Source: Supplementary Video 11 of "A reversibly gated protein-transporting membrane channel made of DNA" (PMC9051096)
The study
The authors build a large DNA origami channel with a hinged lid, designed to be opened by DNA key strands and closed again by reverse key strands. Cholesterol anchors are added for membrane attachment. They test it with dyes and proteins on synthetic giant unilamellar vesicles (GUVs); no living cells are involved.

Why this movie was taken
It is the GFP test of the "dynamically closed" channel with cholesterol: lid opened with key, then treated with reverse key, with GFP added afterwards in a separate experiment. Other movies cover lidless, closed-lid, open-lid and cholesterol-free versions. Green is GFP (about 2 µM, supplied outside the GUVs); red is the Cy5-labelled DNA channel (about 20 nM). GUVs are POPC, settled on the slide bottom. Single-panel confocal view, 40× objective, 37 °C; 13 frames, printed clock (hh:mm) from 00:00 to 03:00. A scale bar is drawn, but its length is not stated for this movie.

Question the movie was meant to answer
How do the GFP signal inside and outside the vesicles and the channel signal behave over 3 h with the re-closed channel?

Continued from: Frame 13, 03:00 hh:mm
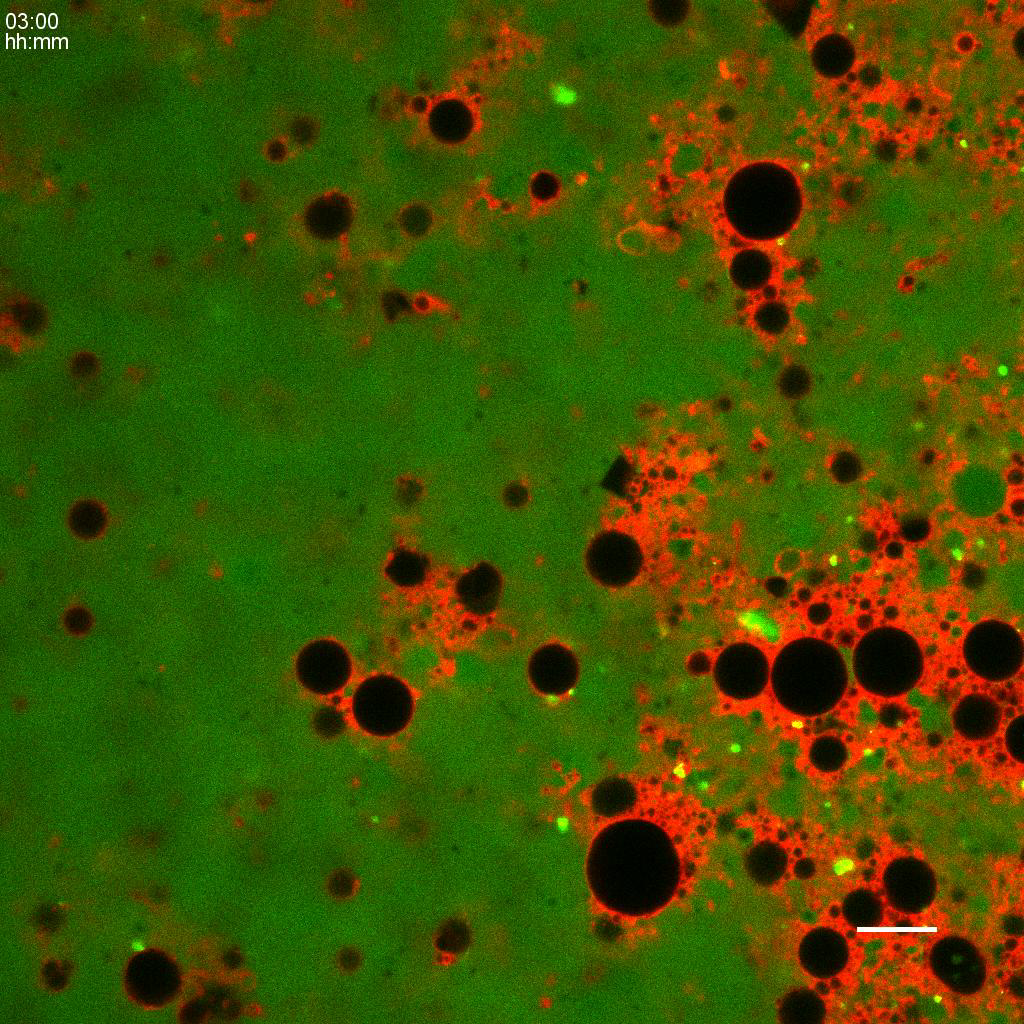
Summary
POPC vesicles are sealed lipid compartments, so GFP supplied outside can enter only through a wide enough pore or a membrane defect. Cholesterol anchors hold the Cy5-labelled channels on the lipid; their designed lumen, about 20 nm across [PMC13261789], would easily pass GFP. At 00:00, GFP filled the medium while nearly all large lumens were almost black, and they stayed so through 03:00. The vesicles I could follow kept their size and neighbours as the field drifted together. One vesicle already held GFP near the outside level at the start and remained filled.

Channel signal rose in every frame to 01:15, thinned in the small-vesicle carpet at 01:30 as focus probably moved up, then fluctuated with focus and ended high at 03:00. Rims of the large clustered GUVs, least affected by focus, brightened by about 40% in the first hour and about 75–80% by 03:00, with the gain slowing. The DNA therefore probably kept accumulating on lipid, mostly early, and focus explains most of the up-and-down in the carpet. This added DNA brought no detectable GFP entry.

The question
Outside GFP rose slowly, by about 15%; the filled vesicle rose with it, which could be a drift in detection or a membrane still open to GFP. All followed lumens that began dark stayed dark for 3 h, and channel signal on lipid rose overall. The frames at 00:00, 01:00, 02:00 and 03:00 show this clearly. The few GFP-filled vesicles and rings do not show new opening, because their interiors were already filled when first seen.

The companion movies make the dark lumens meaningful. With open lids, vesicles begin to fill at about 01:00, often largely within one 15-minute step, and 22 of 37 followed are filled by 02:45; without a lid, 27 of 70 fill by 03:00. With lids closed from the start (0 of 41), or closed lids without cholesterol (0 of 55), none fill, and here the count is also none (0 of 27). Re-closed lids are therefore the best reading. Poorer insertion in this sample is not excluded, because no frame shows whether a channel spans the bilayer; a smaller dye or reopening with key would test it. Exclusion in the first 45 min says little, since open channels had not filled vesicles by then either.

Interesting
1. An oval GUV encloses GFP spots, one from about 01:00 and several brighter ones at 03:00, while its lumen stays dark; another dark vesicle holds one at 00:00. The oval's spots also carry channel signal. They may be nested vesicles or inward buds trapping medium, although focus affects how clearly they show. Moderately sure; z-stacks with a lipid dye, and bleaching outside GFP, would show whether they connect to the medium.

2. A thin, channel-rimmed ring beside the upper large GUV encloses GFP and changes repeatedly: oval at 01:00, rounder at 01:15, shifted by its own width against a neighbouring loop by 01:30, round at 02:00, drawn out at 03:00. This suggests a slack membrane that may be leaky or once ruptured, and perhaps adhering to its neighbour. Moderately sure of slackness, unsure of leakage or adhesion; fast z-stacks and bleaching its interior GFP would test them.

3. Channel signal concentrates among crowded small vesicles. DNA may bridge membranes, or there may simply be more lipid per area. Low confidence in bridging; the companion movie without cholesterol shows almost no channel on lipid, so the anchors are probably needed, and normalising Cy5 to a lipid dye would test the rest.

